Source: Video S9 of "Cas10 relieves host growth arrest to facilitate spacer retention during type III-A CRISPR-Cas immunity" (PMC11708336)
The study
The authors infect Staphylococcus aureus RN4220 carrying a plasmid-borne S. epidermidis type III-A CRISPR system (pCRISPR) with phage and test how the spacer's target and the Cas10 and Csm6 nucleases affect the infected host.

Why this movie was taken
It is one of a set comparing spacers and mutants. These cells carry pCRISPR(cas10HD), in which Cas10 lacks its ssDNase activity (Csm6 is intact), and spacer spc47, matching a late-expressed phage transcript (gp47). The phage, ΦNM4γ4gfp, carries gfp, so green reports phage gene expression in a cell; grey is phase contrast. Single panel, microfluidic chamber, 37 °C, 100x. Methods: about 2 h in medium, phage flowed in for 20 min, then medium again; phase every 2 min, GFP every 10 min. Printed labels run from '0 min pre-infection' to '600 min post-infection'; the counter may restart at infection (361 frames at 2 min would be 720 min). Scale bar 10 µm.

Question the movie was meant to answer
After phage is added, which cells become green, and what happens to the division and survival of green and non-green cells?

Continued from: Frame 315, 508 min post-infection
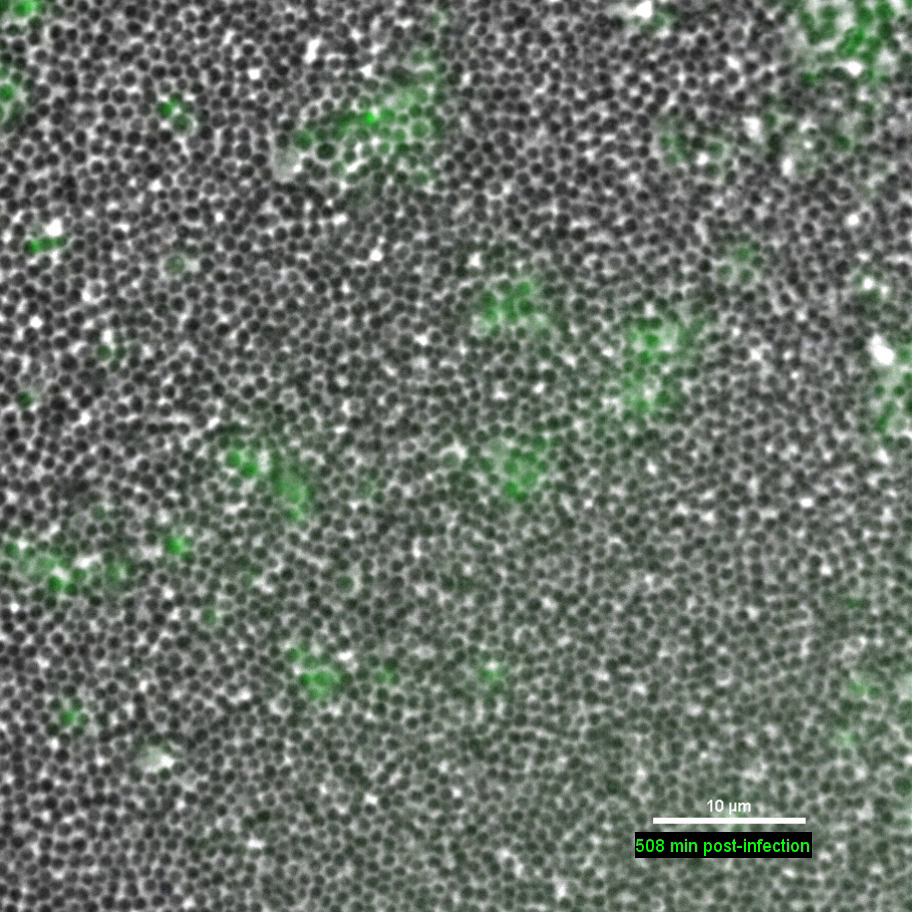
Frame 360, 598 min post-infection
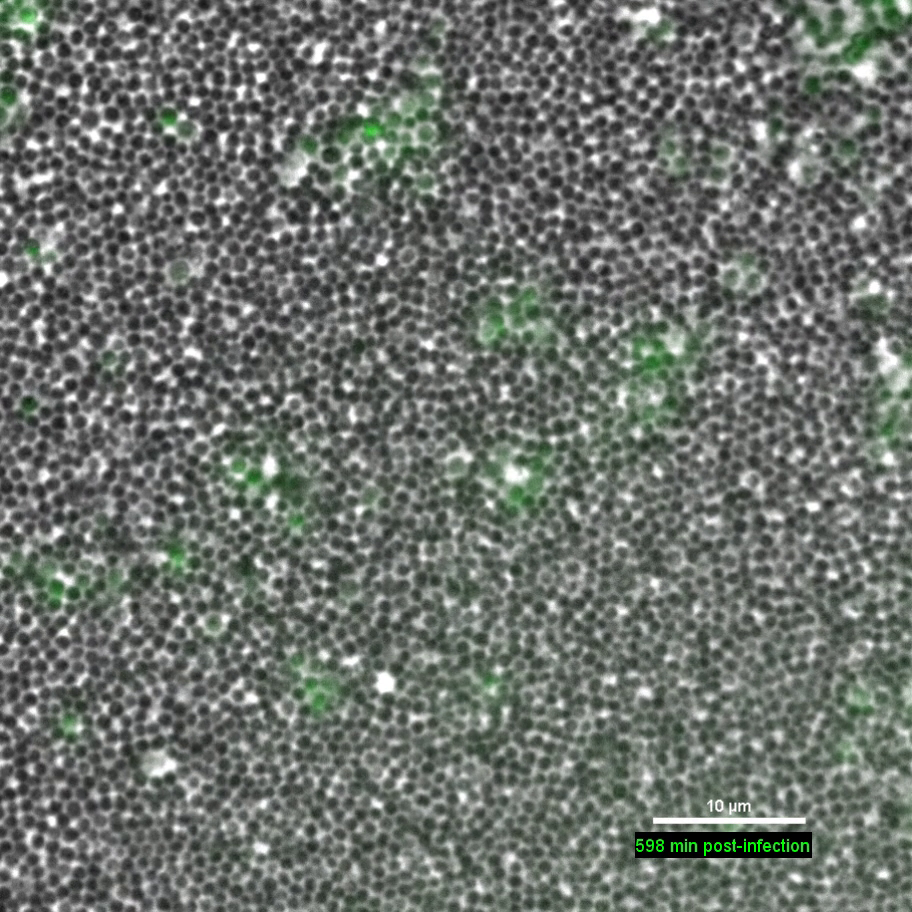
The lawn has reached a near standstill, and the infected cells in it are slowly being lost rather than recovering. GFP-negative cells barely rearrange over 90 minutes, shifting by about 0.1 µm or less, as expected of a crowded, probably nutrient-limited population. Infected cells hold their places without visible division.

Attrition is cell by cell. One faint GFP-bearing cell near the lower group abruptly turns bright between 564 and 566 min and its GFP can no longer be seen. Part of the left-central infected group loses its signal between the 520- and 540-min fluorescence images while nearby members keep theirs, and a bright patch appears in a central cluster at about 594 min. Such local losses suggest death or lysis on top of the general dimming, which bleaching or turnover could explain, though lifting or stacking remains possible.

Neighbouring negative cells still show no clear GFP, so phage spread stays undetected. After nearly ten hours, this fits population protection by lasting host arrest, with no visible recovery of infected cells. The companion movie with the same spacer but no functional Csm6 behaves differently: the initially dark colony cores also light up, infected cells swell and lyse widely, and no lawn forms. That comparison supports Csm6 as the cause of the arrest seen here.

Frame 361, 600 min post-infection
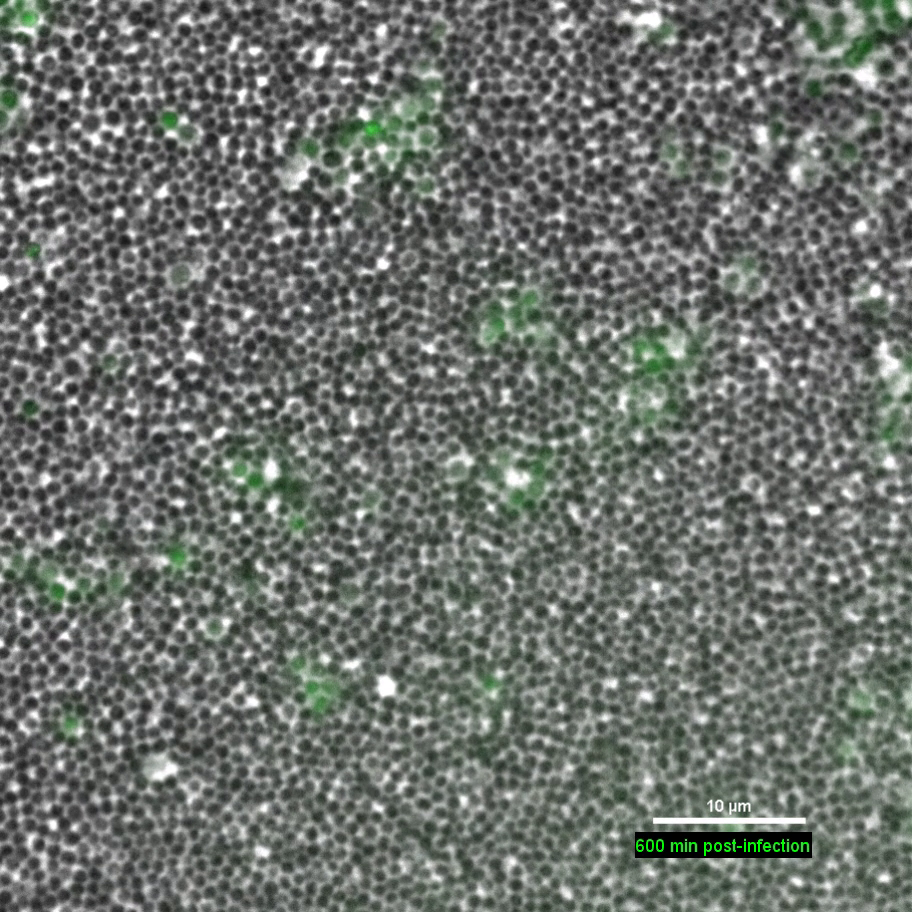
The system does not visibly change in these last two minutes: the crowded GFP-negative lawn holds its arrangement, and the remaining infected cells neither divide nor burst. GFP appears to refresh here, since the reporter now sits squarely over several infected cells it had been slightly offset from. These cells, including the lone one at the upper left, therefore still hold phage-encoded GFP after ten hours, although that does not show ongoing expression or viability. Near the left margin, the faint second signal beside one infected cell disappears, but this could be the same correction rather than a death.

No GFP-negative neighbour clearly lights up in the refreshed image. Infected hosts mostly ended arrested or slowly dying, while negative lineages made the lawn. Low phage release, probably through Csm6, would explain this without Cas10's DNase, but the brief phage pulse and washout also limited reinfection, so the movie alone cannot measure how much protection arrest provided.

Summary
The *S. aureus* cells grow freely while their type III-A CRISPR system is idle, with the fastest lineages doubling about every 40 min before infection. GFP, which reports phage gene expression and is updated here only every 20 min, is present in many cells by the first image at 20 min and in most by 40 min, as expected if the spacer recognises only a late transcript. Infected cells largely stop dividing by about 38 min, although some keep swelling slowly and one builds a septum without separating; most stay intact for hours. One cluster lyses between about 60 and 100 min. GFP-negative cells, mainly inside larger colonies, keep dividing about every 40 min. They reach colony margins by about 182 min, close the last gap by 364 min and nearly stop, probably from crowding, at about 400 min in the centre and right and 450-480 min on the left. Infected cells are pushed apart, dim and are lost one by one through 600 min, with no visible recovery. From other work, Csm6, activated by cyclic oligoadenylates from Cas10, degrades host and phage RNA, is needed mainly against late targets and can arrest growth without Cas10's DNase (PMC7101355); this probably holds the arrest here, although phage damage could contribute.

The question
The movie answers this clearly for visible fates and partly for survival. Most cells become GFP-positive, particularly in small clusters and at colony margins (20-40 min), while packed interiors supply most GFP-negative cells. GFP-positive cells show no sustained division: most remain arrested (38, 182 and 332 min), one cluster lyses (60-100 min), and others die singly, for example at 146-152 and 258-260 min. GFP-negative lineages divide and build the lawn (182-364 min), without clear new infection in their cores. Pale isolated pairs are exceptions, being both GFP-negative and non-growing. Being intact does not prove viability, and a dark cell is not necessarily uninfected. The companion movie with the same spacer but no functional Csm6 supports Csm6's role: there the dark cores also become GFP-positive, cells swell and lyse widely, and no lawn forms, whereas the system with both nucleases intact gives arrested islands in a lawn, as here. Each condition was judged from one field, and washout may also limit spread.

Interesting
1. One cluster lyses almost completely while most stay arrested (60-100 min). Its probable siblings may share lost or mutated pCRISPR, or have received more phage. The lysis is fairly certain; its cause is not. A plasmid reporter, labelled phage and sequencing of lysing lineages could separate these possibilities.

2. Colony interiors produce the surviving lineages, which stay GFP-negative even once exposed (140-182 min). Outer cells may intercept phage during the brief pulse, with little phage remaining afterward; similar dark cores are overrun in the companion movie without functional Csm6, so low phage output from arrested hosts probably matters as much as shelter. I am confident of the pattern, moderately of the explanation. Labelled phage, dispersed versus clustered cells, a second phage pulse and outflow titres would test it.

3. Two pale pairs beside the left-central colony barely grow before infection and remain GFP-negative at 182 min. Low metabolism may block phage expression, or the cells may be dead or adsorb phage poorly. The observation is clear, but only two pairs show it, and the slow pair beside a support became GFP-positive by 60 min and died by about 200-240 min. Viability dyes, labelled phage and an inducible reporter could distinguish these explanations.

